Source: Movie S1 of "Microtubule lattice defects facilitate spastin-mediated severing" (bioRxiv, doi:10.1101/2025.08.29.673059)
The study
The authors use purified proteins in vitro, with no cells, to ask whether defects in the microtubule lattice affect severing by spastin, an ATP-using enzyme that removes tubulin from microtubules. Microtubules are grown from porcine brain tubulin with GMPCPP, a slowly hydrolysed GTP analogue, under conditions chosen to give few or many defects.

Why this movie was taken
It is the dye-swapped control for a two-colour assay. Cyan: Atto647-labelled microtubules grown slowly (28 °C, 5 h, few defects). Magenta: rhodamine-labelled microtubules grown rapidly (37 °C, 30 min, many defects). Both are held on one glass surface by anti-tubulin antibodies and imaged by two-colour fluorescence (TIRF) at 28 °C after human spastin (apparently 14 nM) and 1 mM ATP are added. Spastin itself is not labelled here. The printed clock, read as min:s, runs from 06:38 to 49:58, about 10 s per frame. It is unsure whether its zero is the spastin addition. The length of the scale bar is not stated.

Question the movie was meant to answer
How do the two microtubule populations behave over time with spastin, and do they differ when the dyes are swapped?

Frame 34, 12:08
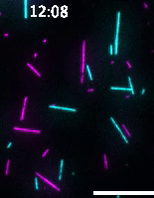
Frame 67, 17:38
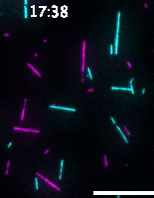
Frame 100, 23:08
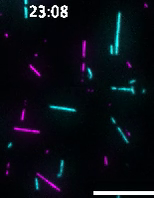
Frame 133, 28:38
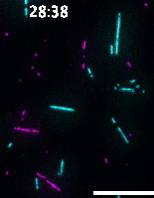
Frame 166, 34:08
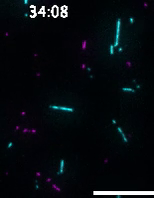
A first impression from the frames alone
The two lattices differ more in how fast tubulin is lost after a cut than in when the first cut appears. Seen: rhodamine rods first notch at about 10:18-10:40 and Atto647 rods at about 14:00, only a few minutes apart. The diagonal Atto647 rod has a clear gap by about 16:00, yet the gap widens very little until about 31:00. The second gap of the longest rhodamine rod (open by about 21:00) widens within minutes, and the long rhodamine rods become rows of dots within about 6-10 min of their first gap. Total length separates strongly only later. Inference: defects may do more than seed cuts. They may also speed erosion of cut ends or the addition of further cuts, which a model with only weak initiation sites does not predict. Label chemistry or lattice-dependent end stability could also contribute.

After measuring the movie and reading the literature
Defect-rich microtubules fall apart earlier, perhaps slightly faster
When an enzyme cuts microtubules grown with many or with few flaws, the less flawed kind loses length about eight minutes later; a small extra slowing may exist, but with nine microtubules of each kind the movie does not show that flaws speed up the loss after a cut.

The tests that would decide this claim, end loss of both lattices without spastin and cut-end speeds in the opposite dye arrangement, cannot be run on the available movies. What can be measured does not establish it.

The first reader saw a cut in a few-defect (Atto647) microtubule stay narrow while cuts in many-defect (rhodamine) microtubules opened fast, and proposed that defects accelerate what happens after a cut. The example is real: the diagonal Atto647 gap opens at about 16 min, is five pixels wide by 22 min and barely wider at 36 min, whereas the second gap of the longest rhodamine rod goes from zero at 20 min to fourteen pixels at 27 min. Yet a lower-left rhodamine gap stays at four pixels from 25 to 31 min, and the diagonal Atto647 rod's second gap reaches six pixels within a minute. Across all gaps that could be followed, width two minutes after opening is the same in both lattices. At six minutes rhodamine gaps are wider at three thresholds (for example 9 against 4.5 pixels, 4 and 6 gaps), but p is 0.14-0.33.

Total length, nine rods of each lattice, shows Atto647 trailing rhodamine by about 8 min from 80% to 20% remaining, and by less at the start and more at the end. The fall from 80 to 20% takes 14.3 and 14.6 min, ratio 1.09 (0.84-1.47). A formal fit speaks against a pure delay: stretching the whole clock by 1.3 fits as well or better, and the combined fit is about 5 min delay plus 20-25% slowing. A slowing that starts only after onset, the reader's version, does not beat the plain delay. Cuts per remaining length are equal overall.

At the same clock time, 24-30 min, rhodamine ends retreat at 87 and Atto647 ends at 40 nm/min, interval excluding zero. The difference is gone at 30-36 min and cannot be seen when Atto647 is taken 8 min later. Retreat quickens with clock time in both lattices, so an early cut may widen slowly in any lattice. Linking that to spastin build-up (Fig. 4B) is inference.

The paper asks the onset-or-rate question and answers that severing starts and finishes earlier with similar progress (Fig. 2B). Tubulin intensity per length falls alike in both lattices (Suppl. Fig. 4). It does not appear to report end speeds. Lattice-dependent GMPCPP shrinkage is known without severing enzymes, and kymograph end rates for katanin.

Seen: later loss, mostly a delay, perhaps modestly slower. Untested: any effect of defects on cut ends. It is ordinary and largely in the source paper.

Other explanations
1. Defects also speed erosion of cut ends (first reader). For: faster same-clock retreat before 30 min; wider gaps at 6 min at all three thresholds; whole-track cut-end test p=0.014 at threshold 0.4 (0.55 and 0.05 at 0.3 and 0.5, ends of one rod not independent). Against: equal gap width at 2 min; no difference at 30-36 min (83 vs 74 nm/min); none after an 8-min shift; 6-min gap test p=0.14-0.33. First-4-min cut-end medians run 95 vs 87, 147 vs 88, 109 vs 97 and 128 vs 81 nm/min, always higher in rhodamine but with overlapping quartiles. About 0.2.

2. The whole process runs about 1.3x slower in few-defect lattices, before and after the first cut (uniform stretch). For: best simple fit in most bootstraps. Against: it assumes the clock starts at spastin addition, which is unsure, and Fig. 2B, read by eye, lies between shift and stretch. It is not the first reader's claim, since onset slows equally. Overlaps with the best explanation.

3. More cuts per remaining length after onset. For: 4 vs 2 gaps at 20-26 min (threshold 0.3). Against: 2 vs 2 at 0.4, equal overall. About 0.1.

4. Dye or display effect. For: different channel scaling and the rhodamine brightness step. Against: the lag survives every threshold, and same-lattice two-dye controls nearly coincide (Fig. 2C,D). About 0.1 as main cause; may add to end-speed differences.

5. Chance and anchoring of single rods: slow and fast gaps occur in both lattices. Likely explains which gap looked slow.

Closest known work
Nearest: the source preprint (opened). Same: earlier onset, similar progress. Differs: cumulative cuts normalised to 100%, no end speeds. Left as new: only the unproven same-clock end-speed and 6-min gap differences.

PMC6618852 (passages opened). Same: end loss under a severing enzyme measured by kymograph and separated from severing. Differs: katanin, taxol microtubules with and without tubulin tails; not a defect-density comparison.

PMC3921467 (passages opened). Same: a lattice difference speeds shrinkage of GMPCPP pig-brain microtubules, more than 20-fold. Differs: no severing enzyme; lattice altered with Mal3.

PMC3093562 (Drosophila katanin-60 severs and depolymerizes at defects): not in the open collection, unread.

PMC13229199 (spastin nanodamage and repair): abstract only; concerns repair with soluble tubulin.

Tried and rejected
- Pure 8-min shift as the whole account: a uniform time stretch fits as well or better, so the claim was narrowed.
- Per-rod 80-to-20% durations as proof of a rate difference: threshold-dependent.
- Pooled end-by-end test: ends of one rod not independent; replaced by rod bootstrap.
- Bleaching or the brightness step as the whole explanation: the lag survives adaptive thresholds.
- Rod length as a confound here: similar lengths. It remains a concern for the paper's full sets, whose mean length per counted item differs (Fig. 2 legend).
- Movie S2 as an end-loss control: gliding, 3 min.
- Not possible here: laser-cut ends without spastin, the opposite dye arrangement as a movie, spastin exposure per rod.

